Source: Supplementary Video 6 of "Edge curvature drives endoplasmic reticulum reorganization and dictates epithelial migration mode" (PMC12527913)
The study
The authors grow sheets of MDCK (dog kidney epithelial) cells around micropatterned PDMS stencils, lift the stencils off to leave gaps with edges of defined curvature, and compare the organisation of the cytoskeleton and organelles in cells migrating into the gaps from convex and concave edges.

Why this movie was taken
It is part of the live-imaging description of the ER during migration, here at a convex edge; a companion movie shows a concave edge. Cells express LifeAct, which marks the actin cytoskeleton (magenta). The cell transfected with mApple-Sec61β, a general ER marker, shows its ER in yellow. No drug treatment is mentioned. Single panel with both channels merged. Cells were seeded 15-18 h before the stencil was lifted. The printed clock runs from 0 to 59 min over 60 frames, so about 1 min per frame; playback is 10 frames per second. Scale bar 10 µm. The direction of migration is not labelled in the frames.

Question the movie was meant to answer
How do the shape and position of the ER behave over time in a cell migrating at a convex edge?

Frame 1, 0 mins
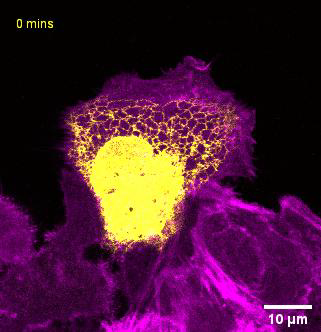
A leader-like MDCK cell is spreading from the convex edge of an epithelial sheet into free space, its ER already extended toward the front. Such cells normally advance by polymerising branched actin in a lamellipodium, gripping the substrate through adhesions and pulling with actomyosin, while junctions hold them to their neighbours. The ER is one continuous membrane system of nuclear envelope, sheets and tubules; in other cells, motors and growing microtubule tips draw tubules outward, and these fuse at three-way junctions into a polygonal mesh. Retrograde actin flow can push back against this extension. The movie asks whether the ER's shape and position hold steady or remodel as the cell migrates.

Here LifeAct shows a broad, thin protrusion with a small ruffle at its tip, facing the cell-free area, so that is probably the migration direction. Sec61β resolves an open tubular mesh filling the front half of the cell and stopping several micrometres short of the actin margin, leaving a nearly ER-free lamella. Around and behind the probable nucleus, ER membrane is much denser, but the signal there is saturated, so sheets cannot be told from packed tubules. Neighbours behind carry thick actin bundles, consistent with contractile tension; this protrusion has few.

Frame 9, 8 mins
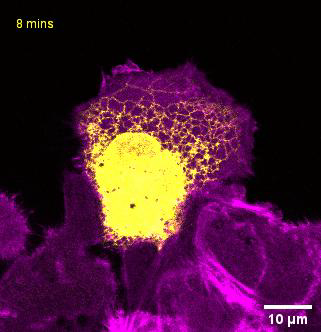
The front of the ER is growing into lamella that was almost empty of it, while the mesh behind keeps its overall form. By about 2-3 min a faint Sec61β tubule lies ahead of the mesh; by 8 min it is a thin arc, roughly parallel to the leading edge, joined back to the network by a few strands and about 2-3 µm beyond the former ER front. Microtubule-based pulling followed by tubule fusion probably built these large, sparse polygons, although microtubules are not labelled.

Actin protrusion has shifted along the same edge: the original tip ruffle fades within a few minutes, and on the other side of the front the margin starts to bulge at about 2-3 min, with a bright LifeAct ruffle there from about 4 min. The ER arc appears behind it at nearly the same time, so this cannot show which leads. Meanwhile one flank draws in by about 3 µm and its ER moves with it, while the dense perinuclear ER shifts only slightly. Individual polygons rearrange, but the ER's front-weighted layout persists.

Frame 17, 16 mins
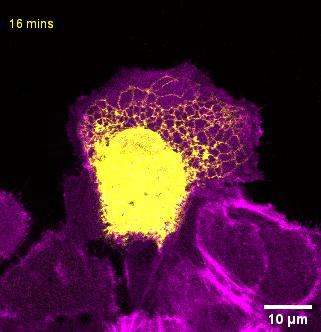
The ER is probing the lamella with fast-growing tubules while the cell gains little ground forward. Within about a minute of the last note, a Sec61β tubule reaches some 2-3 µm beyond the arc, toward the original front corner. It persists to 16 min as a narrow loop ending close to the actin margin. That speed suits motor- or microtubule-tip-driven pulling, but a single event cannot identify the mechanism. The corner ahead of it edges out by about 1 µm around 12-13 min and then settles back, so this tubule invaded lamella that was already there, without waiting for new protrusion.

On the other side of the front, the arc becomes smaller polygons from about 13 min, as the ruffle, still active at 11 min, disappears and the margin beneath it withdraws by more than 1 µm. Loss of reach there coincides with retraction, without showing which causes which.

Both flanks spread by about 1-2 µm; ER tubules follow on one but not clearly on the other. The dense ER over the probable nucleus edges forward by about 1 µm. The outermost tubules remodel within minutes, while the bulk layout holds.

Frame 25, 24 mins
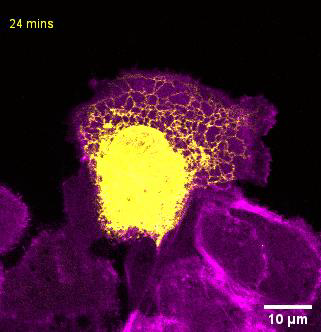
The ER is consolidating its hold on the front lamella: the lone exploratory loop has become part of a network. Between about 18 and 24 min, Sec61β tubules branch and join around it into large polygons, and by 23 min a thin tubule runs along the front just inside the actin margin. That margin does not advance, and the original front corner draws back by about 2-2.5 µm, so the ER fills lamella that already exists, probably by tubule pulling and fusion.

The flank beside the neighbour with thick actin bundles does the opposite. From about 18 min it pushes out spiky, ruffling lobes, the larger gaining about 3 µm, mostly after 20 min, yet the ER stays near its old boundary and even pulls in at the lower corner. New lamella can therefore stay ER-free for several minutes, perhaps because microtubules have not entered or retrograde actin flow holds tubules back. The dense ER barely moves.

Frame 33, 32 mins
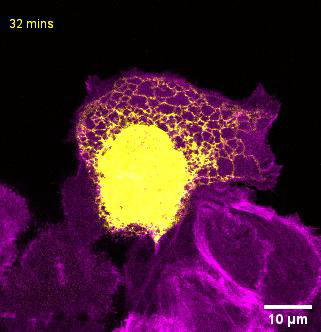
The ER is now entering the flank lamella that actin built earlier, so here protrusion clearly came first and ER followed roughly 10 min later. By about 27 min the two ruffling lobes have joined into one sheet, and the lower corner gains some 2-3 µm over the interval. Sec61β tubules creep toward the upper corner from about 27 min. Near 29 min a single, almost straight tubule shoots toward the lower part of the margin, and by 31-32 min it has bent into an arc 3-4 µm beyond the former ER boundary, ending near the ruffling lower corner.

The straight start suggests pulling along a microtubule, and the later bend could reflect a shifting track or retrograde flow; neither is labelled. This supports the earlier idea that new lamella stays ER-free until tubules can invade, and much of the area between the corners is still empty.

At the front, the margin holds and the mesh persists while its polygons rearrange. The dense ER stays put, so remodelling remains peripheral.

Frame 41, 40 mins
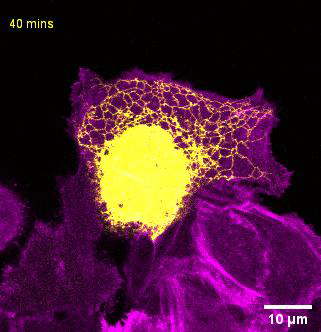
The ER is turning its first probes of the flank lamella into a network. Sec61β tubules pack into the upper corner, running roughly parallel along a LifeAct-rich strip and reaching close to a margin that does not advance. Around 36 min several short tubules point toward the empty lamella between the corners, then link into polygons over the next minutes. The lone lower arc straightens and ends in a small junctioned cluster by 40 min, as if taut and anchored. Pulling along microtubules and tubule fusion would explain this, but neither is labelled. The lower corner's actin gains another 2-3 µm, and its tip again stays ER-free.

At the opposite front corner, a small ruffle broadens into a lobe, mostly after about 36 min, pushing the local margin out by about 3 µm. A faint tubule loop enters its base by 40 min, but that base is lamella that has stood there, largely ER-free, since about 24 min. The ER therefore lags actin by some 15 min here, no less than on the flank. The dense ER and the front-weighted layout persist.

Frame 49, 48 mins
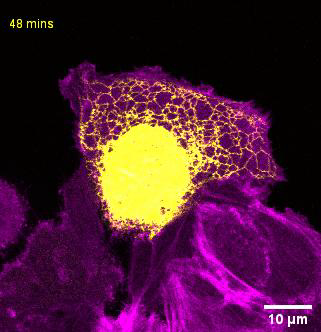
The ER has now nearly filled the flank lamella. From about 41 min, Sec61β tubules run from the small cluster along the lower border toward the corner, and by 45 min they reach its tip. Polygons also close across the formerly empty area between the corners, bringing the mesh to within about 1-2 µm of the margin by 48 min.

Actin contributes by giving ground: the lower corner's broad ruffling lobe shrinks to a point after about 43 min, and the upper corner's spike withdraws by about 2-3 µm. The ER-free rim therefore narrows from both sides. The upper corner's parallel tubules become a mesh there, so the invading network outlasts the protrusion that preceded it.

At the opposite front corner, LifeAct shows bright ruffling and the lobe gains another 2-3 µm. Tubules reach its base, but most of it stays ER-free, again consistent with actin leading. Just behind it, the margin draws in toward the ER, and a tubule now lines that edge. The dense ER barely moves.

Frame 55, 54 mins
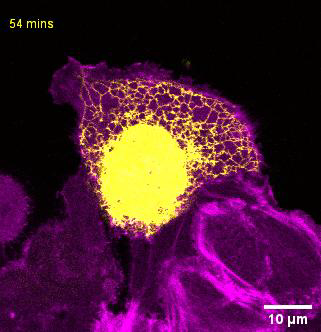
The cell is pulling in the flank it had just colonised, and the ER comes back with it. The lower corner withdraws by about 4-5 µm, mostly after 50 min, and the upper corner by 2-4 µm, turning the concave margin between them rounded with short actin spikes, some probably retraction fibres. Sec61β polygons stay close behind this edge and begin to crowd, so the mesh is probably being compacted as adhesions release and actomyosin contracts (neither is labelled). Filling lamella with ER therefore does not secure it against retraction. Beneath the withdrawing corner, the neighbour's ruffling lamella pushes outward; contact between the cells may contribute.

At the opposite front corner, the actin lobe gains about 2-3 µm. Tubules at its base draw out into long, nearly straight strands by about 50 min, reach roughly 2 µm farther forward by 52 min and then hold, suggesting pulling along microtubules or stretch. Most of the lobe is still ER-free, so actin leads again. The dense ER barely moves, so the ER's reach is shifting between corners around a stable core.

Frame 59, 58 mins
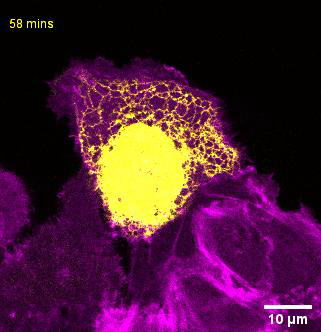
The cell keeps withdrawing its flank and compacting the ER there, while the opposite side of the front spreads, so its protrusive area is shifting along the edge. The flank margin draws in by another 4-5 µm, at a fairly steady 1 µm/min or so, with short LifeAct spikes along it. The Sec61β boundary comes back by almost the same distance. The polygons shrink and crowd but stay joined, which supports the earlier reading that retraction squeezes an existing mesh. Some tubules may also be shortening or fusing.

Along the front, actin ruffles gain about 1 µm while the mesh border holds, widening the ER-free rim. The opposite lobe broadens along its side more than it advances. The straight tubules at its base shift about 1 µm outward, yet most of the lobe stays ER-free, so actin still leads.

The dense ER hardly moves. Over nearly an hour, then, the ER's front-weighted layout and central mass have persisted, while its periphery followed local protrusion with a variable delay and retraction almost at once.

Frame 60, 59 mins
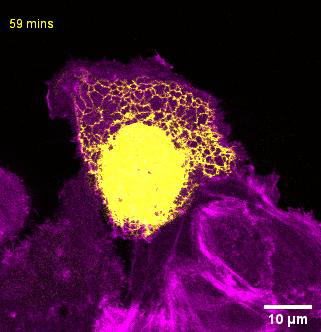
The flank's retraction is slowing in this last minute, while its ER keeps drawing inward. Along much of the flank, the LifeAct margin holds, bulges slightly in small, thin lobes or draws in by only a few tenths of a micrometre, but the Sec61β boundary comes back by roughly 0.5 µm. The ER-free rim, about 2 µm wide while mesh and edge moved back together, therefore widens to about 2.5 µm. New actin assembly at the edge, with retrograde flow or tubule shortening behind it, could uncouple them, but the rim has varied this much between earlier minutes, so this may not be a real change. The crowded polygons stay joined.

At the front, actin fills a notch in the margin by about 1 µm, and a ruffle pushes out a small spike. The opposite lobe gains a bright LifeAct rim and a squarer lower corner, yet the straight tubules at its base do not advance, so it ends mostly ER-free. The dense ER stays put: protrusion is still led by actin, with peripheral ER adjusting around a stable, front-weighted network.

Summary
An MDCK leader-like cell extends and withdraws actin-rich lamella while its continuous ER network continually refits itself to the changing periphery. At 0 min, Sec61β marks a dense central mass and an open tubular mesh facing the free space, with an ER-free lamella ahead. By 16-24 min, tubules branch and join through front lamella that already exists. On one flank, LifeAct lobes form from about 18 min; tubules enter from about 27-29 min and nearly fill the area by 48 min. This flank then withdraws, and its mesh becomes smaller and more crowded by 59 min, while a lobe at the opposite corner grows and stays mostly ER-free. Microtubule-based pulling and tubule fusion probably extend the network, and actomyosin contraction probably compacts it, but neither is labelled. The front margin makes little net advance as a whole: one side gains about 4 µm while the original tip side loses about as much. The dense mass seemed nearly still between notes, yet comparing 0 and 59 min shows about 2-3 µm of forward drift.

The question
This movie answers the question partly. The peripheral ER stays an open tubular mesh throughout, biased toward the free space, around a dense central mass that drifts slowly forward. Its front border advances about 4-5 µm, mainly by 16-24 min, then roughly holds (0, 16, 40 and 59 min). Individual tubules and polygons remodel within minutes; the mesh follows new protrusion after a long, variable delay and retraction almost at once (40, 54 and 59 min). Saturation hides the form of the central ER, so sheets there cannot be assessed. One cell with little net advance cannot show what is typical, and this movie alone cannot attribute the layout to convex curvature.

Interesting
1. The ER enters new lamella after different delays: first probes after roughly 10 min on the flank, about 15 min at the base of the opposite lobe, with lasting mesh later still and most of that lobe empty at 59 min. Microtubule entry may set the delay, opposed by retrograde actin flow. The delay is clear; the cause is a guess. In cultured cells most ER tubule movement is motor-driven sliding along existing microtubules, with growing tips contributing less (PMC7090928). Imaging microtubules with the ER, then applying low-dose nocodazole or Arp2/3 inhibition, would test it.

2. Retraction crowds the flank mesh but leaves it connected (54-59 min), so the ER may take up shape change by compaction. I am fairly confident of the crowding, less of conserved membrane. Unsaturated volumetric imaging could measure tubule length and junctions during local, optogenetically triggered contraction.

3. The dense mass changes from a lobed, tapered shape at 0 min to a smoother oval by 40 min while drifting forward. The nucleus and central ER may be repositioning together, though saturation or a focus change could contribute. A nuclear marker with lower-exposure z-stacks would tell; disrupting LINC complexes would test nuclear coupling.

